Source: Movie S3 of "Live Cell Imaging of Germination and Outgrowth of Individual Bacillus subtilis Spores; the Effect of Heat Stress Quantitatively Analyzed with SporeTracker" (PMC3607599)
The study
The authors build a closed, air-containing slide chamber and an image analysis program to follow single Bacillus subtilis spores and cells over time, and test what a heat treatment does to spores.

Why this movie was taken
It is part of the check of the chamber, using vegetative cells rather than spores, with no heat stress. Laboratory wild-type strain 1A700 (trpC2), taken from early exponential shake-flask culture, lies between a cover slip and a thin 1% agarose pad with 100% defined minimal medium (MOPS-buffered, glucose and ammonium) at 37°C. Single-panel phase contrast, 100X objective, no fluorescent marker; cells look dark on grey. Frames were taken every 30 s or 1 min; the paper mentions 481 images over 4 h, but this file has 241 frames, so the exact interval is unsure. No clock or scale bar is visible in the supplied frames.

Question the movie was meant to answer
How do individual vegetative cells behave over time in this chamber on minimal medium, and how does this compare with well-aerated shake flasks?

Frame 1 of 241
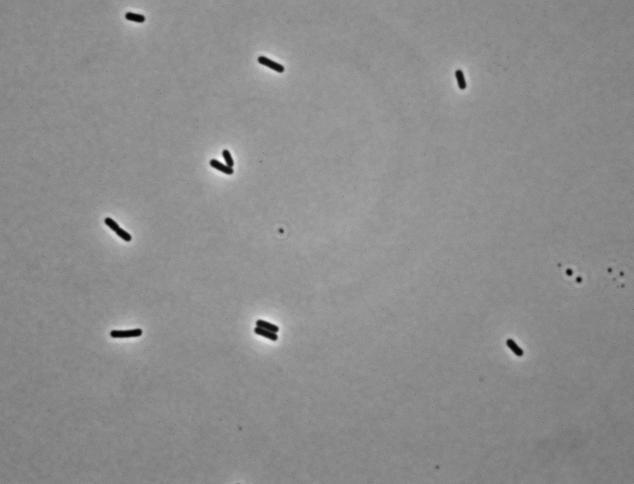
These are vegetative *Bacillus subtilis* cells, rods that make biomass from glucose and ammonium; this trpC2 strain also needs tryptophan, presumably supplied in the medium. In work on this species, MreB-associated synthesis machinery inserts new peptidoglycan along the cylinder wall, so each rod lengthens at nearly constant width. FtsZ then assembles at midcell between segregated chromosomes, a septum is built, and autolysins later split it so the daughters separate. Growth is fastest with respiration, so the air sealed in with the thin agarose pad matters: the movie tests whether cells here elongate and divide as regularly as in an aerated flask, and whether individuals differ.

About ten rods lie at eight well-separated sites, so each can found its own microcolony with little early competition. All are uniformly phase-dark, as expected for hydrated, intact cytoplasm, and none shows the bright refractile core of a dormant spore. Their lengths differ roughly twofold, which fits an unsynchronised population caught at different cell-cycle stages. One long rod narrows near its middle, probably at a division site, while two pairs, one side by side and one V-shaped, may be recently separated sisters. A single frame cannot show that the cells are growing; the small dark specks are too small to be intact rods and are probably debris.

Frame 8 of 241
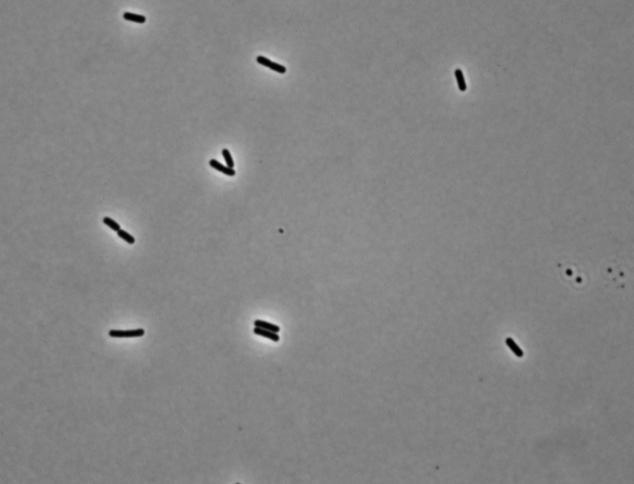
The rods are growing, so the cells taken from the flask are already making biomass on the pad, with no obvious long lag. Most single rods are roughly a tenth longer and no wider, as expected if new wall is inserted along the cylinder while turgor stretches it. A slight focus change makes individual estimates rough.

The long rod suspected of dividing has now done so. Its waist deepened steadily over the interval, and two daughters of similar length now meet only at their new poles, slightly out of line. The septum was probably already under construction or complete at the start, and what the movie shows is autolysins splitting it and the new poles rounding up. Phase contrast cannot show when the two cytoplasms were sealed off. The slight offset suggests the wall link is loosening as both halves lengthen against the agarose.

The longer rod nearest the top now has a faint midcell notch, possibly the next division. Shorter rods only elongate, which supports the unsynchronised population.

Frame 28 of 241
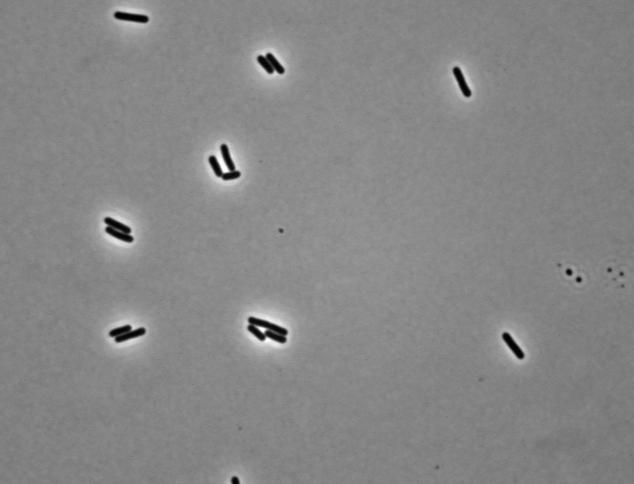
The population is now dividing cell by cell: four more rods have split, taking about eleven cells to fifteen, while three single rods have only lengthened, by about a third to a half. If growth is exponential, that means doubling in roughly 35-50 frames, plausible for glucose minimal medium if frames are about a minute apart.

Separation goes slowly, then fast. A notch deepens over many frames, the rod kinks there, and the daughters soon swing or slide alongside each other. Probably autolysins cut the shared wall unevenly, leaving a brief hinge, while growth against the agarose and surface adhesion fold the sisters together. The first divided pair did this too, supporting the idea that the original side-by-side cells were sisters. The notched upper rod did divide, as suspected.

Individuals differ: the long lower-left rod produced clearly unequal daughters, and in the original side-by-side pair one cell has divided while its similarly long neighbour has not separated. So even probable sisters divide out of step.

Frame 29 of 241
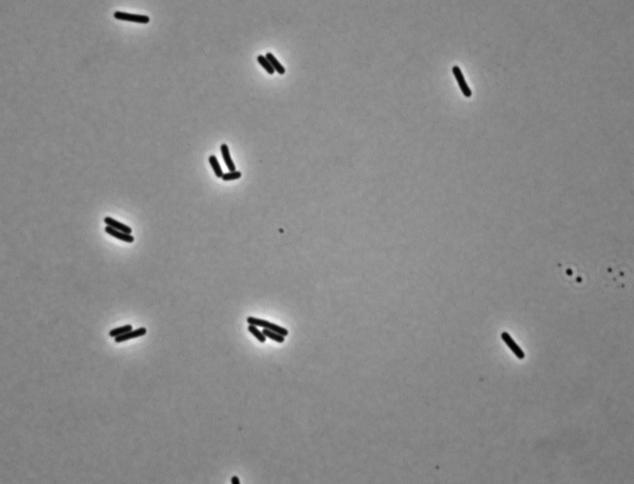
The population is between visible divisions: the count holds at about fifteen cells and no rod newly separates. At the doubling time estimated earlier, a cell should lengthen by only about 2% per frame, too little to measure here, so the lack of clear elongation does not mean growth has paused.

The one real movement is in the three-cell group that began as a side-by-side pair. The right-hand new daughter slides along its long, undivided neighbour, toward and partly past its sister, by roughly a tenth of its own length, while the other two cells barely move. A cell that shifts alone like this is probably free of any strong wall link to its sister. The likely drive is released strain from growth against agarose, or adhesion and capillary forces drawing the cells together. This supports the fast folding phase after slow cleavage. The long neighbour bends slightly near its middle, perhaps an early division site, but has no clear notch.

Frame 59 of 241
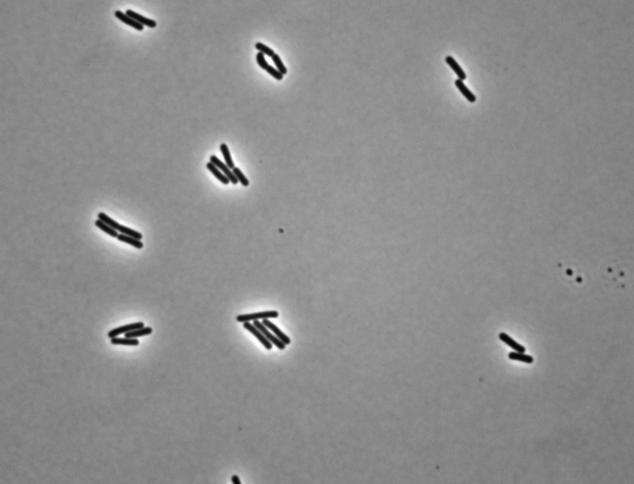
Nearly every lineage has now gone through a visible division, so the chamber is supporting continued growth: the count rises from about fifteen to about twenty-four (one or two constrictions are ambiguous). The two daughters of the long, bent neighbour, which split within five frames, then lengthen about 1.5-1.6-fold in 25 frames, a doubling in roughly 36-43 frames. Taken together, the sites need about 41-45 frames to double their cell material, against 32-38 over the first thirty frames, so any slowing is still slight and oxygen and nutrients are probably not yet strongly limiting.

The three rods that had only elongated have all divided, but out of step, the lower-right one first. In the unequal lower-left pair, the longer sister divides while the shorter is still elongating. This fits division timing tied to cell size, which helps correct unequal births, though one pair proves little.

The kink-then-fold sequence repeats: the top-left sisters go from bent to side by side within about five frames. In the probable V-shaped lineage, neighbours also swivel parallel, presumably through growth, adhesion and agarose confinement, beginning compact microcolonies.

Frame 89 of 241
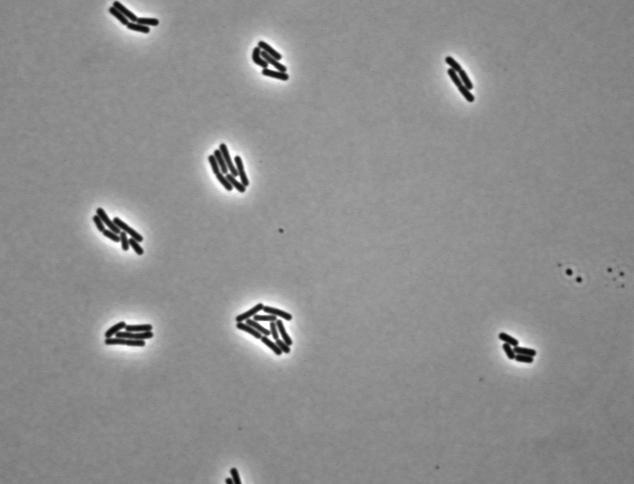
The microcolonies keep dividing, now roughly 40 visible cells against about 25, but growth has slowed. Cell material rises only about 1.3-1.4-fold over the interval, a doubling in roughly 60-75 frames against 41-45 before. All the colonies that lie fully in view slow, large and small, so the cause is probably shared, such as adjustment to the pad or a drop in oxygen or a nutrient, rather than crowding in one colony; an uneven frame interval could also contribute.

The lower-right and top-left pairs have each become four, but in the middle-left group of four only two cells clearly split while their similarly long neighbours still elongate. The two upper-right sisters slide side by side as they lengthen, then both pinch near midcell within a few frames of each other, nearly in step.

In the largest colony, the long top cell notches, splits, and its daughters buckle outward into a peak. Neighbours reorient around small gaps, yet all cells remain in one layer. Probably elongation pushes crowded cells against one another, and new septa act as hinges where the strain is released.

The shorter lower-left sister has now divided too, later than the longer one, consistent with size-linked timing.

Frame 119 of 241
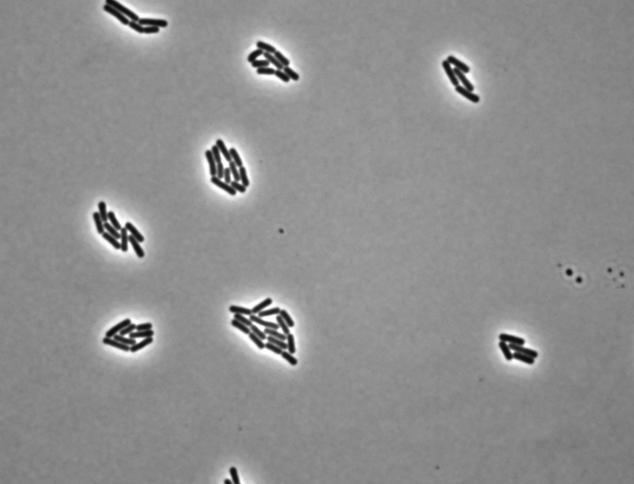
Growth is now turning into rearrangement as well as division: the count rises from a little over 40 cells to roughly 60, while every colony stays one layer thick. Cell material grows less than cell number, only about 1.3-fold, or some 75-80 frames per doubling, so long cells are finishing pending divisions and the average cell gets shorter. The lower-right four, none of which separates, also lengthen only about 1.3-fold; their outlines are well exposed, so crowding can hardly fake the slower growth. In other work, B. subtilis adjusts division to nutrient supply, for example through UgtP, which restrains FtsZ when nutrients are rich [PMC8270655]. Shorter cells would fit slower growth, but the cause is not shown here.

In the largest colony, the peak opens early as one sister slips past the other and points outward. That sister later kinks and divides, and one daughter swings away, so new septa again act as hinges. The central colony bows apart into a lens-shaped gap, which a short cell then enters and fills. Probably end-to-end elongation makes rows buckle, while agarose and adhesion hold the cells together.

The lagging long cells in the middle-left and lower-left groups have now split, so their delay was variation in timing, not arrest. The four upper-right cousins, just separated, bow apart around a gap and then slide alongside one another.

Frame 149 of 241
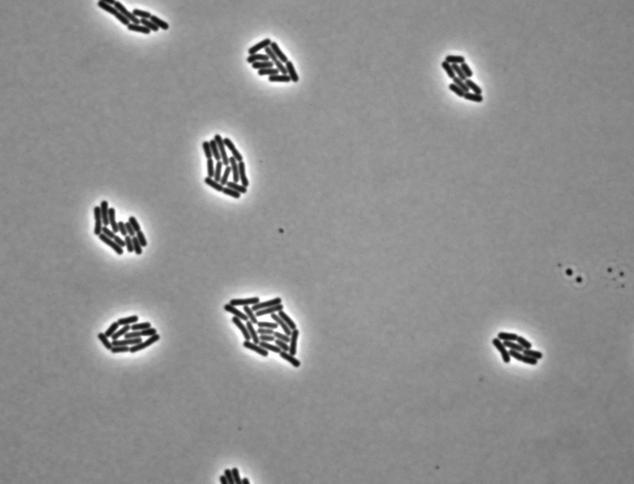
The colonies are still dividing and are now packing into locally aligned blocks. The upper-right group goes from four cells to about eight, mostly in the last ten to fifteen frames. Its four close relatives thus divide nearly together, probably because they have similar sizes and birth times, although other lineages have drifted apart. The lower-right group, which had only lengthened, divides too, so its lag was not arrest. The total count rises by roughly a third to a half, with overlaps making it approximate, while cell material rises about 1.3-fold or slightly less, a doubling in 80 frames or a little more. Growth thus continues at roughly half its initial pace; whether oxygen or a nutrient sets this limit cannot be seen.

In the largest colony, the daughter that had swung outward lies flush beside its neighbour within about five frames, and the upper-left cells then pivot to flatten the edge. Probably lateral adhesion and capillary squeezing under the agarose recover what growth had pushed out. In the middle-left colony, right-hand cells divide into short, parallel daughters, but a cleft persists between blocks, so closing gaps is not automatic. All colonies remain one layer thick.

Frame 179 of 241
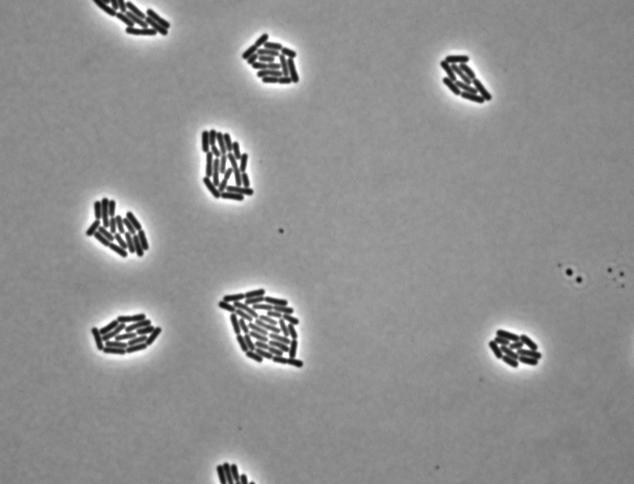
The colonies are still growing, and crowded cells now rearrange in sudden jumps, probably releasing strain that growth has built up. In the largest colony, growth opens gaps below the tilted top-right cells; then, within about five frames, those cells swing into line with the interior and the gaps nearly close. In the colony above it, the long right-hand cell kinks and splits early. Its upper daughter falls in beside the top row within about two frames, while the lower one stays tilted as the right edge bows outward, then flips upright in a single frame about fifteen frames later. Probably growth loads the new-pole hinges until adhesion and agarose pressure pull the rods parallel. Because the late jumps in these colonies come within a few frames of each other, a small disturbance of the pad may have helped trigger them.

The outcome depends on geometry: in the middle-left colony, a lower-left daughter splays outward and the cleft narrows but persists.

The upper-right group's roughly eight cells lengthen about 1.2-1.3-fold without clear new separations, so these relatives remain roughly in step, while the lower-right group's protruding cell divides and its colony compacts. Interior cells of the largest colony look paler, probably from overlapping phase halos rather than lysis, since they keep their rod outlines. All colonies remain one layer thick.

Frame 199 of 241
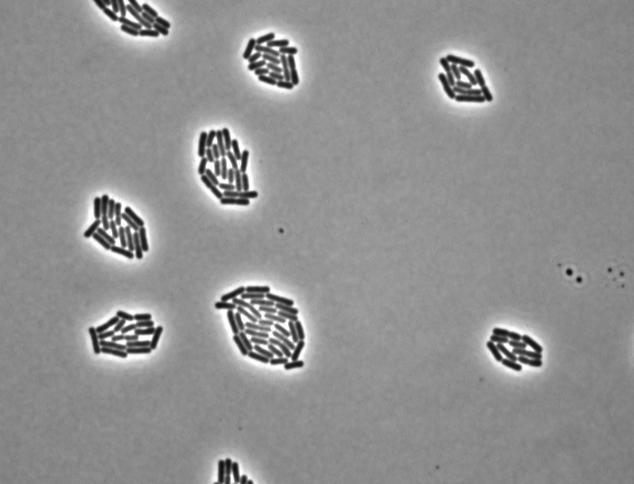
The colonies keep growing, and several spaces that growth opened are now being filled by division. In the colony above the largest one, the tilted cell inside the triangular gap splits about midway. Its lower daughter then swings flat against the bottom row within about seven frames, and neighbours close in. Freed from its sister, a short rod can probably turn where the longer one was jammed. The middle-left cleft, which had persisted, is now nearly filled by interior cells lengthening into the upper block, though the splayed daughter still juts out.

Elsewhere division and growth open space. In the upper-right group, an inner cell splits early and one short daughter swings crosswise, and its neighbours then bow apart around a lens-shaped gap; about half of the eight relatives divide by the end, so they are still loosely in step. The lower-left colony's upper edge kinks outward. In the largest colony, the top edge flattens and the lower-right corner cells pivot over the last few frames, but the projecting left cell stays out. Packing thus seems to depend on local geometry and division timing. The colonies remain one layer thick, with no sign of arrest.

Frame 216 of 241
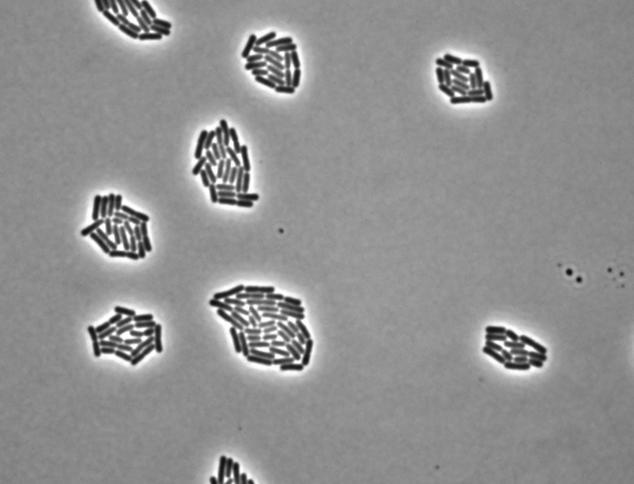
The upper-right relatives now divide in another cluster: several edge cells, including those along its left side and bottom row, split into shorter rods. The lens-shaped gap closes mainly over the last six or so frames as cells shift inward. Their earlier near-synchrony has therefore loosened but not vanished, and shorter rods can probably turn into space that longer ones bridged.

In the lower-left colony, the tilted right-hand end cell snaps nearly perpendicular to the rows within about three frames. The bottom row then bends outward more gradually into a point, as if growth pushing against the end cell were relieved by buckling at a cell junction. In the largest colony, the lower-right cell settles against the edge, but upper-left cells fan outward beside the projecting one. The colony above it gains an outward-angled left cell as its lower-left edge cell divides, while the middle-left daughter still projects.

The lower-right group mainly lengthens and shears. Colonies remain one layer thick and keep expanding, with no visible arrest.

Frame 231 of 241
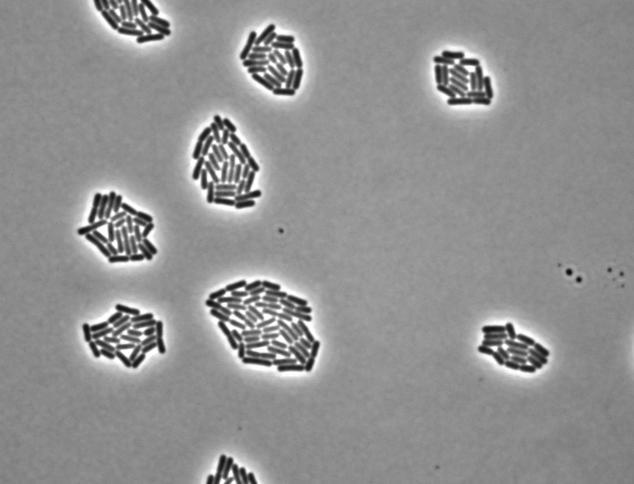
The lower-right group, which had mainly been lengthening, now divides in a cluster: several edge rods become shorter pairs, and one short upper cell swivels almost perpendicular to its neighbours in about the last five to eight frames. Its lag was again timing, not arrest.

Edge divisions elsewhere also make hinges, but they can fold either way. In the middle-left colony, the right edge starts to cave in around the middle of the interval and deepens into an inward V, while the cells below splay outward. Probably end-to-end elongation buckles the row once a weak junction gives way. The lower-left colony's left end cell kinks and splits, and the largest colony's long top cell divides into daughters that arch outward.

In the colony above the largest, the outward-angled left cell turns steadily toward the edge, but its lower pole still sticks out, while a bottom-row daughter tilts parallel to its protruding neighbour, so alignment still follows some buckling. The upper-right relatives mostly lengthen and shift. All colonies remain one layer thick, and growth continues.

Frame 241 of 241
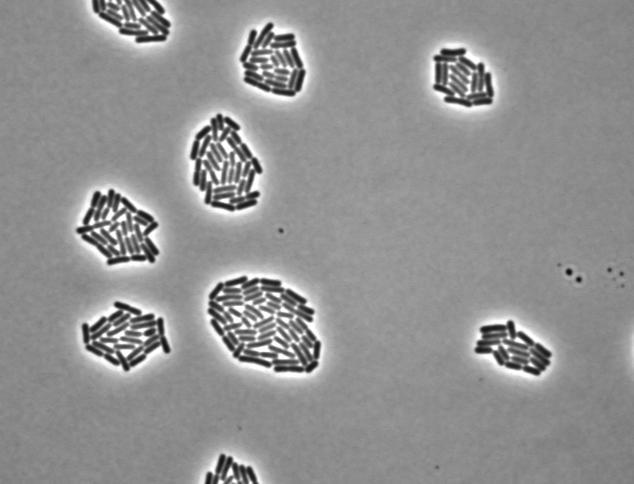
The crowded colonies are mostly relaxing into tighter packing. In the largest colony, the projecting left-hand cells fold into the edge within about five frames, and the outline becomes a smooth oval. In the colony above it, the angled left cell finally comes to lie flush along the edge, and the protruding bottom-right cell splits into two late in the interval. In the lower-left colony, the gap behind the buckled point closes early as a bottom cell swings nearly perpendicular to the rows. Adhesion and agarose pressure probably drive these moves; tightening is not universal, since the middle-left colony's right-hand V persists although its inner gap shrinks.

Cells lengthen slightly, with few clear new separations, as expected for about a sixth of a cycle. The lower-right founder now has roughly 16-18 descendants, about four doublings, or 60 frames per doubling on average. That average hides a change of pace: cell material doubled in about 35-40 frames at the start, in roughly 70-80 through the middle, and in 60-70 at the end. If the movie spans four hours, one frame is about a minute. The chamber therefore sustains growth to the end in single-layer colonies, without visible arrest or lysis, but not at a constant rate, and this movie alone cannot show how the rate compares with aerated flasks.

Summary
Vegetative *B. subtilis* rods convert glucose and ammonium into biomass, lengthen at nearly constant width, divide near midcell and separate. In other work, MreB-linked synthesis builds the sidewall, FtsZ directs the septum and autolysins split it. Elongation was evident by frame 8, with no obvious long lag, and the narrowed founder had already split. Four more rods had divided by frame 28, and nearly every lineage by frame 59. About ten cells became roughly 40 by frame 89 and 60 by frame 119; the lower-right founder left about 16-18 descendants by frame 241. Growth was not steady: cell material doubled in about 35-40 frames over the first sixty, then in about 70-80 for most of the movie, and in 60-70 at the end. At one frame per minute these are minutes. Sisters usually kinked at the new poles, then folded parallel, making compact microcolonies. Later, elongation buckled rows and opened gaps, which division and sudden swings often closed. All colonies stayed one layer thick, without visible lysis or arrest.

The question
Partly answered. Individual cells grow and divide repeatedly throughout (frames 1, 29, 119, 199, 241), and lineages that lagged later divided, so the chamber supports sustained growth on minimal medium. Individuals differ in timing: the long neighbour in the original side-by-side pair divided later than its companion (frames 28-59), and the lower-right group lagged until after frame 119. The pace is not constant: every unclipped colony slows between about frames 40 and 120, including the well-exposed lower-right cells, where crowding cannot explain it. The flask comparison is not answered: there is no flask data here, the frame interval is uncertain, and oxygen was not measured.

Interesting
First, growth slows to about half its initial rate in large and small colonies alike, then partly recovers. A shared cause is likely, such as transfer from shaken culture, oxygen, a nutrient or illumination; a changed frame interval is less likely because the change is gradual. I am confident of the slowing, not the cause; a clock on the frames, a dark control and an oxygen sensor would test it.

Second, sisters separate and fold together, so no long chains form. Laboratory strains often grow as chains in exponential phase, and cells lacking SigD stay mostly chained [PMC13277317]. In the same study's movie on complex TSB medium, cells are longer and form bent chains, so agarose alone does not break the links. Medium-dependent growth or autolysin activity may decide; a SigD reporter and *lytF* mutants on both media would test it.

Third, crowded cells rearrange within one to a few frames, as at frames 179 and 241. Such jumps coincide between colonies no more often than chance, so most are local rather than jolts of the pad. In *E. coli*, daughters held at their old poles push on each other and buckle rapidly [PMC5856753]; something similar may happen here, but the forces are not shown. Faster imaging and varied pad stiffness would help.

Fourth, the largest colony outgrew the rest, expanding about 24-fold in area against 15-20-fold elsewhere. This may be inherited growth-rate variation, but it is one colony; comparing sisters with unrelated cells would decide.

